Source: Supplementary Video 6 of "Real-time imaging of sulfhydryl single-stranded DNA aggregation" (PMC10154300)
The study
The authors use in situ liquid-phase transmission electron microscopy to film synthetic single-stranded DNA carrying a sulfhydryl (-SH) group at each end (SH-ssDNA), and ask what disulfide bonds do to its behaviour and structure. There are no cells.

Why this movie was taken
It follows individual SH-ssDNA macromolecules in liquid at nanometre resolution. The DNA is in phosphate-buffered saline, in a layer about 100 nm thick sealed between two 10-nm silicon nitride membranes. The study uses 0.5 or 5 µM DNA; which was used here is not stated. Electron dose rate is 60 e⁻ Å⁻² s⁻¹. It is a single greyscale panel with no stain or fluorescent marker: contrast comes from electron scattering, and the DNA appears darker than the noisy grey background. Scale bar 10 nm. There is no printed clock; the methods give one frame per second, played 6 times faster than real time. The file has 301 frames. The text and the supplement describe Videos 5 and 6 differently, so the exact event chosen is uncertain.

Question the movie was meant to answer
How do neighbouring SH-ssDNA macromolecules behave relative to one another over time, and do their positions, sizes or shapes change?

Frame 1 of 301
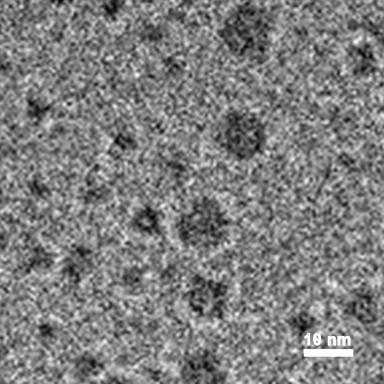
Single-stranded DNA is a flexible, negatively charged chain that coils and folds back on itself. Phosphate repulsion tends to keep chains apart, but the salt in PBS screens it to under about 1 nm, so neighbours can come close. Here each strand ends in thiols, which can oxidise to disulfides: joining a strand's own two ends would close a loop, while joining different strands would build dimers or larger assemblies. The beam matters too, since radiolysis of water makes oxidants and radicals that can probably form or break such bonds. The movie asks whether neighbours stay independent, approach, merge or exchange material.

At the start the DNA sits as separate, compact bodies of unequal size. Several roundish ones are about 8–10 nm across, while smaller ones are nearer 5 nm, including one with a paler centre that could be a closed loop, though noise or defocus could mimic this. It lies only a few nanometres from a large neighbour, with no clear bridge between them. The larger bodies may hold several strands, but projection alone cannot count them. Freely diffusing coils would blur within a one-second exposure, so these are probably held at or near a nitride membrane. One frame cannot show which bonds exist.

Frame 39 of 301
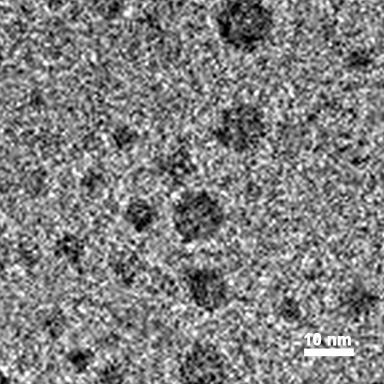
The DNA bodies stay separate over this interval, with no lasting approach, fusion or bridge. The large ones and their small neighbours shift together by about 1–2 nm, which is drift of the sample or stage rather than movement of individual macromolecules. The small body beside the central large one remains about 11 nm from it, centre to centre. In free liquid, a 5–10 nm coil would diffuse micrometres within a second, so this fixed spacing supports tethering to a nitride membrane.

Within each body the outline and density fluctuate. The small neighbour looks irregular, then compact again, without a lasting trend in size. Flexible strands rearranging locally could do this, but noise at this dose is about as large. Its pale centre does not persist, so my earlier closed-loop suggestion is now weaker. Being a few nanometres apart has not been enough for joining: screening permits contact, but anchored chains probably rarely bring reactive thiols together. Bond state remains unseen.

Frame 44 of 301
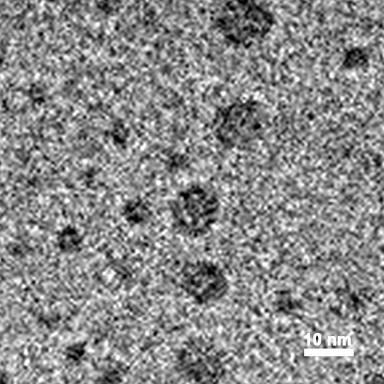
The DNA bodies remain separate and anchored over these roughly five seconds, with no merging, bridging or visible exchange of material. The large bodies and small neighbours shift together by about 1 nm, again drift, and the small body next to the central one stays 11–12 nm from it, centre to centre.

The central body briefly shows a darker rim and mottled interior, but looked more evenly filled a second earlier. The small body between the two upper large ones fades and sharpens without a trend. Loosely coiled strands could shift density this way while one contact pins them to the membrane, but shot noise could produce the same flicker, so neither change shows a loop opening or strands being lost.

At this dose rate, five seconds adds about 300 e⁻ Å⁻². The bodies keep their overall size, so the beam is not visibly breaking them apart, although bonds may still be changing unseen.

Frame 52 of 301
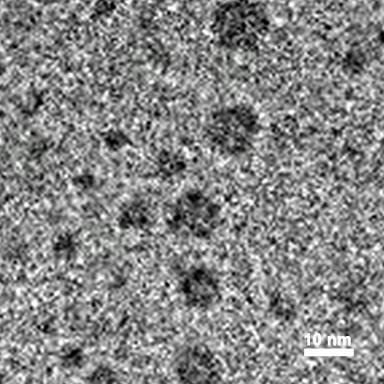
The SH-ssDNA bodies remain independent over these eight or so seconds, with no merging, bridge or visible transfer of material. Large and small bodies alike drift by about 1–2 nm in roughly the same direction, and the small one beside the central body stays about 12 nm from it, centre to centre. Small departures from this shared drift are no larger than the uncertainty set by their fluctuating outlines.

The small body between the central large one and the large one above it looks denser over the last two seconds, having been faint before. A tethered coil gathering its loose segments could do this, as could a strand settling onto the membrane, but comparable bodies fade at the same time, so it is not yet growth. The central body's rim becomes lumpy on the side facing its neighbour, yet a gap of a few nanometres remains. If thiol-bearing ends reach across it, they are too thin to resolve here, and no lasting link has drawn the pair together.

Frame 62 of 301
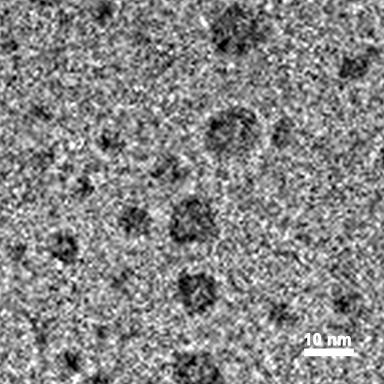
The SH-ssDNA bodies keep their identities and spacing over these ten or so seconds, with no fusion, bridge or one-way transfer of material visible. The large bodies drift together by about 1 nm, and the small body beside the central one stays roughly 12 nm away, centre to centre. The denser look of the body between the central and upper large ones, noted last time, did not last: it fades within two seconds and is still diffuse now, so it was flicker and not growth.

The small body at the far left of the central pair has looked rounder and fuller, about 5–6 nm, for the last few seconds, after being irregular. A tethered coil spreading or picking up a loose strand could do this, but it was also broad briefly earlier, so growth is unproven. Small bodies vary relatively more than large ones, probably because they hold fewer strands and scatter less, nearer the noise. Ring-like rims appear on some bodies but do not persist, so they do not establish closed loops.

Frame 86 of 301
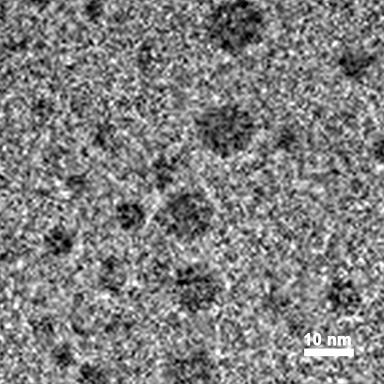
The SH-ssDNA bodies stay independent over these 24 or so seconds, with no merging or dark bridge, although the dose has risen by about 1,400 e⁻ Å⁻². The small body beside the central one gathers into a dense, round form late in the interval, yet remains about 12 nm away, centre to centre. A coil can probably compact around its anchor without moving toward a neighbour, and nothing shows that a disulfide causes this.

The small body beside the upper large one weakens midway, then shows faintly about 12 nm from it instead of 10. Its strand may have swung about its tether, but so faint a centre is poorly defined. The far-left body is irregular again, so its earlier fullness was not growth. Near the scale bar, one small body ends denser while its neighbour fades. Strand transfer could do this, but both had flickered before and no material is seen crossing between them.

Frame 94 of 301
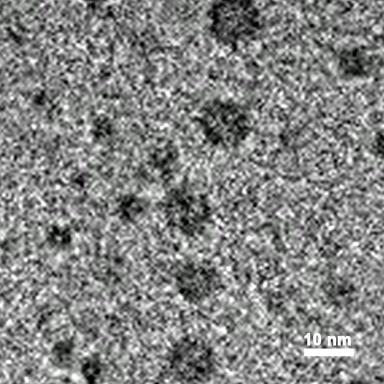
The SH-ssDNA bodies remain anchored and separate over these eight or so seconds (about 480 e⁻ Å⁻² more dose), drifting together by a little over 1 nm. The small body beside the central one keeps its 11–12 nm centre-to-centre spacing as its outline loosens and tightens, so its compact form last time was not a step toward joining.

The small pair near the scale bar argues against the strand transfer I considered: both are visible together midway, then both are weak at the end, whereas exchange should make one gain as the other loses. The faint body to the lower left of the central one disappears, returns as a pale patch and fades again. A loose coil moving in and out of a compact shape could do this, but so could noise on so few strands.

The body between the central and upper large ones ends with patchy density toward the central body. A strand could be reaching across, but one second of weak contrast does not establish a bridge.

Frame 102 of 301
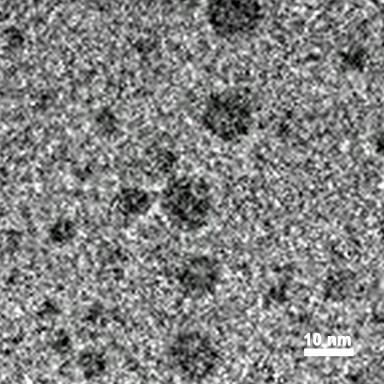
The SH-ssDNA bodies still behave as separate, anchored macromolecules over these eight or so seconds, drifting together by about 1–2 nm. The closest pair ends slightly nearer: the small body beside the central one goes from wedge-shaped midway to compact, then spreads to about 6 nm wide, leaving a pale gap of roughly 3 nm. Its centre is now about 11 nm from the central body's, at the low end of the range seen so far. A tethered coil could be extending loose segments across the gap, but this is only the final second, so approach is unproven.

The patch suggesting a strand reaching from the body above toward the central one does not persist, weakening that bridge idea. The far-left body stretches, then rounds up within about two seconds, as a flexible coil around a fixed contact might. A faint body at the lower left recurs at nearly the same place, so it is probably a weakly scattering anchored strand and not random noise.

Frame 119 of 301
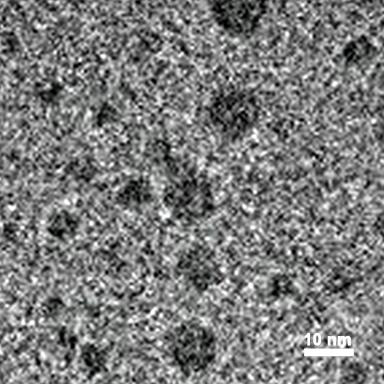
The SH-ssDNA body just above the central one is now being drawn toward it, the first directed movement of a neighbour in this movie. It is compact at first, becomes diffuse, and reforms about seven seconds in. It then stretches toward the central body and ends as an elongated trail running into that body's edge, with its centre of density 8–9 nm away instead of about 10. Density recurring in the same gap, and lasting longer toward the end, makes a coil reaching across more plausible than when I discounted the earlier patch. A loose segment that catches on the neighbour could pull the rest of its chain after it, or hold it until weak membrane contacts slip. Projection could still overlay strands at different depths, so this is not a proven disulfide link, and the central body is not yet visibly enlarged.

The small neighbour beside the central body stays about 10–12 nm away, centre to centre, so its possible approach last time did not continue. All the bodies drift by about 1–2 nm, and the large ones keep their size after roughly 1,000 e⁻ Å⁻² more dose.

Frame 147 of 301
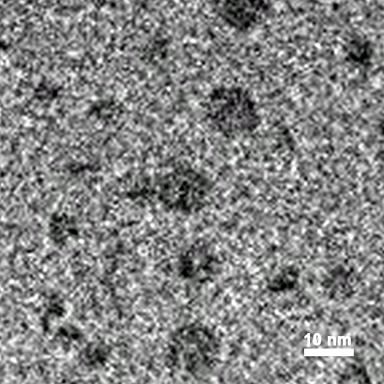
The body above appears to merge into the central SH-ssDNA body, and the one beside it then makes contact. In about the first ten seconds the upper neighbour's trail shortens from its outer end to a stub on the central body's edge and then is gone, while the central body bulges and shifts about 1 nm that way relative to the other large bodies. Fading alone would not produce this shift, so the coil was probably absorbed. The side neighbour, clearly separated at first by a pale gap, goes from about 10–11 to 8–9 nm from the central body's centre. From about halfway, density spans that gap and stays.

Other large bodies keep their spacing, so drift cannot explain the approach, and my view of this pair as fixed was too strong. Touching strands may be entangling or forming a disulfide bridge while weak membrane contacts slip. Bonds are unseen and overlap in projection remains possible for the side pair, so that is contact, not proven fusion. At the lower left, two of three small bodies also become linked by density in the last several seconds, while the third stays apart.

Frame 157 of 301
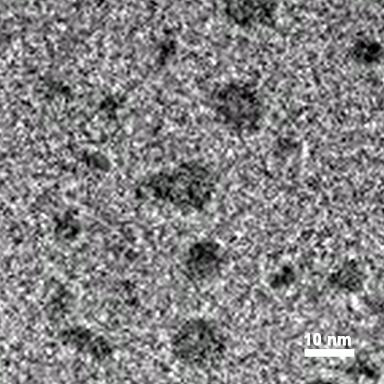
The side neighbour and central SH-ssDNA body now behave as one joined assembly, so the contact suspected last time has become lasting. Density spans their former gap throughout these ten or so seconds, and no pale gap reopens. The two-lobed outline becomes a continuous wedge, shortening from about 17 to 15 nm only at the end, while other bodies share a drift of 1–2 nm. Flexible coils probably interpenetrate, with segments sliding inward as membrane contacts slip. A disulfide between strands could hold them together, but entanglement or beam-made crosslinks could too. The taper shows that the coils have not yet rounded into one body, and overlap in projection is now less likely but not excluded.

The upper neighbour does not reappear as a separate body, as expected if it was absorbed. At the lower left, two small bodies touch and end as one elongated patch about 12–13 nm long, while a third a few nanometres off stays apart. A trail between the pair near the scale bar breaks within seconds. Contact is therefore not always followed by joining.

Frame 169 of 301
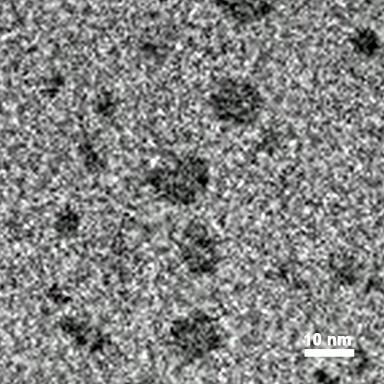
The joined central SH-ssDNA assembly keeps contracting, then stalls short of rounding up. It shortens from about 15 to 12–13 nm in the first couple of seconds and holds that length for the remaining ten, still tapering toward the former side neighbour. No through-going gap reopens, although a shallow notch marks the old junction in the last second. Interpenetrating coils could slide together quickly, then be held back by membrane contacts or crosslinks. Disulfides could be among these, but their presence cannot be read from the shape. Lasting contact makes chance overlap still less likely.

The lower-left pair stays one elongated, beaded body throughout, 11–12 nm long, supporting a separate joining event, also without rounding. The small body beside the upper large one creeps from about 12 to 10 nm from it, centre to centre. The body below the central assembly stretches toward it in the final seconds, perhaps a loose segment extending, but a gap of a few nanometres remains. The small body near the scale bar weakens, with no matching gain by its neighbour, so desorption or loosening is likelier than transfer.

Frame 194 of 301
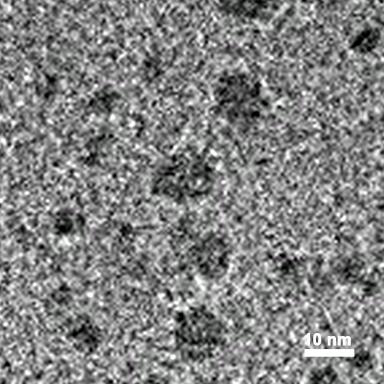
The joined central SH-ssDNA assembly resumes relaxing after its stall: its tapered side persists for about eight seconds, fills in within the next four, and leaves a broad oval of roughly 12 by 10 nm for the rest of the interval. Its length hardly changes, so material probably redistributes within the shared coil as membrane contacts slip. No gap reopens, which strengthens fusion over overlap, although disulfides, entanglement and beam-made crosslinks remain indistinguishable.

The lower-left pair follows more slowly. It shortens from about 11 to 9 nm and widens slightly, with its centre midway between the two original bodies. Loss of one end would leave the centre on the survivor, so this fits delayed merging.

The body below the central assembly loosens to about 12 nm long, with a lobe on its facing side. A gap remains and its dense part ends about 2 nm farther away, so the earlier stretch was not an approach. The small body beside the upper large one reaches that body's edge and is last seen as a short spur on it, so it is probably being absorbed, although so faint a strand could also be desorbing. The small body to the left of the central assembly weakens without visible transfer.

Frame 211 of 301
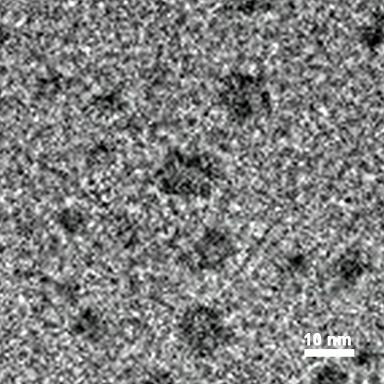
The merged central SH-ssDNA assembly has settled into a lasting state. It stays a single oval, about 12 by 10 nm, over these 17 or so seconds, and no gap reopens despite roughly 1,000 e⁻ Å⁻² more dose. It also does not become circular. The shared coil has probably relaxed as far as its remaining membrane contacts or crosslinks allow, so the join is stable even though its chemistry is unseen.

The merged lower-left body contracts from about 9 to 7 nm long, apart from brief elongations. The distinct small body 8–9 nm from it is not a piece of it: a third coil has stood there since the start and remains separate, so being close does not ensure joining.

The body below the assembly does the opposite. Its loose lobe comes away as a patch 6–8 nm from it, and the body shrinks from about 9 to 8 nm across, so it has probably shed a strand. The spur on the upper large body is gone within a few seconds. Near the scale bar, one body gathers from scattered patches into a denser coil about 11 nm from its neighbour. All the large bodies share about 1 nm of drift.

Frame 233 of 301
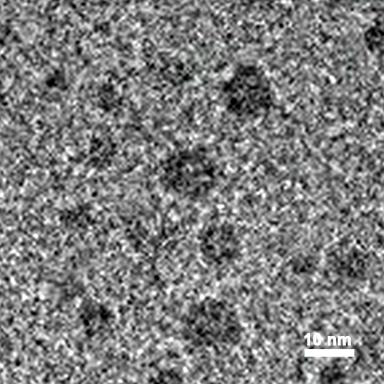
The merged central SH-ssDNA assembly relaxes at most a little further, from an oval of about 12 by 10 nm to 11–12 by 10 nm. The change is gradual and small beside the flicker at its edge, but the earlier taper does not return. My statement that it had relaxed as far as its contacts allowed was therefore perhaps premature. Segments may keep redistributing within the shared coil as individual membrane contacts slip. No gap reopens after roughly 1,300 e⁻ Å⁻² more dose, so the join persists, although its chemistry remains unseen.

The merged lower-left body rounds up to about 6.5–7 nm across, completing a second fusion that began as a beaded pair 13 nm long. The small coil 7–8 nm from it flickers but stays separate, as it has from the start. The pair near the scale bar also flickers, at 9–11 nm apart. The patch shed by the body below the assembly now stands about 10–11 nm from that body and does not rejoin it, while the body keeps its reduced size. The large bodies share 1–2 nm of drift.

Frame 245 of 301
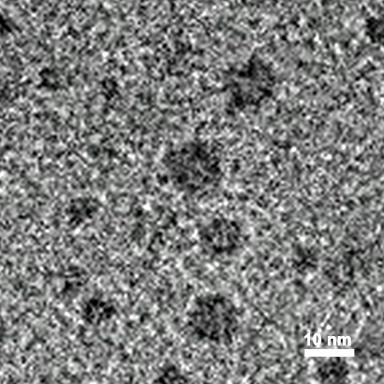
The merged central SH-ssDNA assembly holds its nearly round state, 11–12 by 10 nm, over these 12 or so seconds. Its edge and interior flicker, but no gap reopens and the long, tapered outline does not return after roughly 700 e⁻ Å⁻² more dose. The earlier rounding has therefore lasted, as expected if the strands share one relaxed coil, whatever mix of disulfides, entanglement or beam-made crosslinks holds it.

The merged lower-left body likewise stays compact, about 6.5 nm across. The small patch that appears, fades and returns about 7 nm from it is the neighbouring third coil, still unjoined. The far-left body tightens again in place. Such second-to-second changes in small bodies are no larger than the flicker of the liquid around them, so they need not be real coil motions. The diffuse patch shed by the body below the assembly keeps changing shape without building a bridge.

The larger member of the pair near the scale bar fades in the last second, and the upper large body looks notched, but both looked fuller just before, so neither shows strand loss. The large bodies share 1–2 nm of drift.

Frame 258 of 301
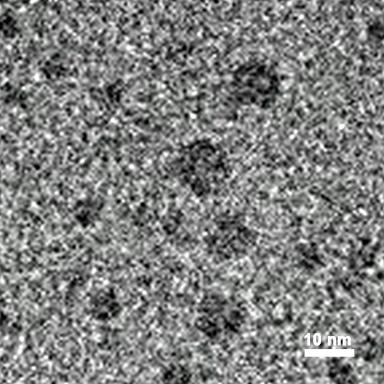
The merged central SH-ssDNA assembly remains one body over these 13 or so seconds, with no gap reopening after nearly 800 e⁻ Å⁻² more dose. Its outline is round late on, then slanted, then narrower with a lump on the side facing the body below. Because these shapes swap within about two seconds, they probably reflect noise and loose segments shifting around a joined core, not another relaxation step.

The body below pales for several seconds, looks ring-like, then returns broader and diffuse, still about 15–16 nm from the assembly, centre to centre. It keeps its reduced size, so no further strand loss is evident, and the brief ring does not establish a closed loop. The patches beside it still form no lasting bridge.

The notched upper body fills out but keeps a small lobe on its side toward the assembly, probably a loose strand at its edge. The larger member of the pair near the scale bar is not fully restored: it stays paler while a separate patch gathers about 6 nm from it, so its coil may be splitting or shedding DNA. The lowest large body ends cleft, but it was whole two seconds earlier, so splitting is unproven. The large bodies share 1–2 nm of drift.

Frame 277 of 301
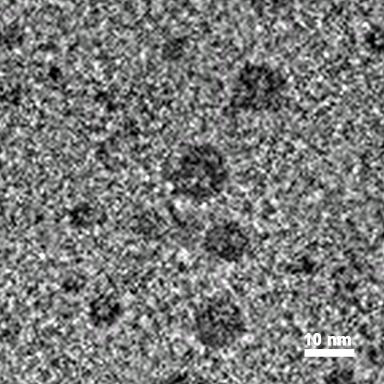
The merged central SH-ssDNA assembly stays one body over these 19 or so seconds, despite about 1,100 e⁻ Å⁻² more dose. It is pointed toward the body below early on, briefly broader, then nearly round at about 11 nm across. The lump seen last time therefore did not pull away as a separate strand, which fits loose segments moving around a joined core. The join has lasted, but its chemistry is still unseen.

The lowest large body closes its cleft within about three seconds and stays whole, so it had not split. The upper large body keeps its small lobe. The body below the assembly pales midway, then gathers into a compact coil about 8 nm across, yet remains 15–16 nm from the assembly, centre to centre. Compaction and approach are thus probably independent: its chain can tighten around a fixed membrane contact. The diffuse material beside it ends as a slanted streak without a lasting bridge.

At the lower left, the separate third coil shows again about 8 nm from the merged body without joining it. Near the scale bar, the larger body stays pale and its companion patch persists, so this DNA has not regathered.

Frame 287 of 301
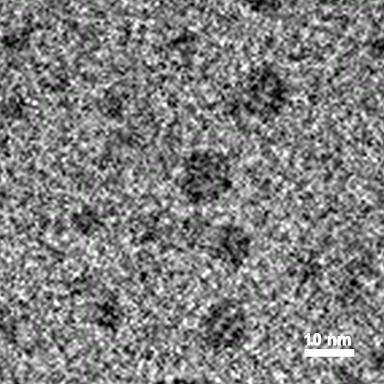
The merged central SH-ssDNA assembly remains one rounded body, about 10–11 nm across, over these ten or so seconds. No gap reopens after another 600 e⁻ Å⁻², and its brief changes in outline do not last, so the strands behave as a settled, joined coil whose linking chemistry is still unseen.

The diffuse DNA beside the body below draws into a trail roughly 12–14 nm long after about two seconds, then breaks into patches within the next second. One patch sits against that body for a few seconds without merging. Weakly scattering, tethered strands probably stretch and retract here, so contact alone again fails to join neighbours. The body below loosens and ends narrow, yet stays about 15 nm from the assembly, centre to centre.

At the lower left, the separate third coil comes and goes from view while the merged body becomes narrower in the last few seconds. This could be coil rearrangement or partial loss, but similar outlines have reversed before. The large bodies share 1–2 nm of drift.

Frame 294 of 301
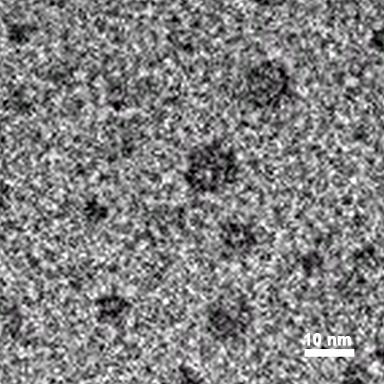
The merged central SH-ssDNA assembly remains one coil about 10–11 nm across over these seven or so seconds, after another 420 e⁻ Å⁻². It lengthens for about a second late on, then is round again, and its paler centre at the end resembles earlier transient rims. Loose segments probably shift around the joined core, whose linking chemistry is still unseen.

The merged lower-left body argues against the partial loss I considered last time: it broadens within a second, narrows obliquely, then ends about 7 nm wide. A coil rearranging around its anchor, or noise at its edge, fits this better. The separate third coil beside it recurs faintly and fades without joining. The far-left body goes from diffuse to compact, about 4–5 nm, in place, a change no larger than the surrounding flicker.

The diffuse DNA beside the body below the assembly fades over the last three seconds with no matching gain by its neighbour, so loosening or desorption is likelier than absorption. That neighbour stays about 15 nm from the assembly, centre to centre, while all share nearly 2 nm of drift.

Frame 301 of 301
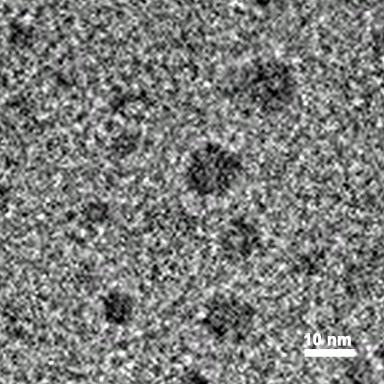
The merged central SH-ssDNA assembly ends as one rounded coil about 10–11 nm across, still without a reopened gap. Its paler centre lasts about another second, then fills in, so it was shifting segments or noise and not a stable ring.

Its unjoined neighbours stay in place. The body below loosens and pales but stays about 15 nm from the assembly. The merged lower-left body narrows, then ends compact, about 6 nm wide. Near the scale bar, the smaller coil weakens, spreads toward its neighbour for about a second, then turns diffuse without joining it, too brief to separate from noise.

Over the whole movie, two small coils joined the central body in turn, a lower-left pair merged and rounded, and a faint strand probably joined the upper large body, while the body below shed material. Other close neighbours never joined. Disulfide exchange between terminal thiols could have locked the joins, but entanglement or beam-made crosslinks remain possible. The study's thiol-free ssDNA movie shows only specks up to about 3 nm, which favours thiols in building bodies this large, but a reducing agent under the same dose would be needed to test what holds each join.

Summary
SH-ssDNA is a flexible, charged chain. PBS screens its phosphate repulsion, and terminal thiols can oxidise to disulfides within or between chains. Most bodies, probably held weakly on a nitride membrane, drift together and creep only a few nanometres relative to one another. Second-to-second flicker of their density is no larger than that of the liquid, so only changes lasting several seconds are safe to read.

At one frame per second, the central body takes in two small neighbours in turn. The one above stretches into a trail from about 110 s and is drawn in by about 130 s. The side neighbour, 10–12 nm away until about 119 s, touches at about 134 s and forms a wedge about 17 nm long. This shortens to about 13 nm by 160 s, becomes a 12 by 10 nm oval by 181 s, and is about 11 nm across late on. It stays joined to 300 s. At the lower left, two small coils link at about 135–150 s and round into one by about 230 s. Flexible coils probably touched, interpenetrated and relaxed as membrane contacts slipped. Disulfides may lock them, but entanglement or beam-made crosslinks could too, after about 18,000 e⁻ Å⁻².

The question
Neighbouring SH-ssDNA macromolecules mostly keep their places, but some close ones approach, join and round up. Frames 1 and 86 show separate bodies, about 10 and 5–6 nm wide. Frames 112–129 show the upper neighbour drawn in, frames 134–157 contact and a wedge, and frames 169–301 contraction, rounding and one lasting body. Frames 137–233 show the lower-left pair going from a beaded 13 nm to a round 6.5–7 nm. The small body beside the upper large one probably joins it (frames 160–197). The reverse also occurs: the body below the assembly sheds a patch and shrinks (frames 180–217). The movie answers the positional and shape question clearly for the central and lower-left joins. Overall the answer is partial, because noise limits sizes, projection hides depth, and bonds are invisible.

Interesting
1. All partners appear to move. The merged central body settles about 3 nm from where the large partner began, toward the two lost neighbours, roughly as if all three met near their common centre. Its size is close to the 11 nm expected if their volumes add. Simple desorption of the neighbours would not do this. Fairly confident; test by drift-corrected tracking over many pairs.

2. Rounding takes one to two minutes and stalls. A simple fluid droplet this small should relax far faster. Surface friction, crosslinks, or the very viscous liquid reported next to charged nitride windows (PMC7029903) could restrain the coils. Moderately confident in slow relaxation, not in its cause. Compare thiol-free DNA, reducing agent and several dose rates.

3. Joining is selective. A third small coil at the lower left stays separate although only 7–9 nm from the merged body, and the pair near the scale bar, about 9–14 nm apart, never joins. Reactive ends may rarely meet or may already be closed in loops. The study's thiol-free ssDNA movie shows only specks up to about 3 nm, consistent with thiols building larger bodies, though other conditions may differ. In irradiated albumin, hydrated electrons open disulfides that re-form between molecules (PMC11354859), so the beam itself could drive joining. Low confidence; vary thiol number and oxidation state, score contact outcomes, and check dimers on non-reducing gels.

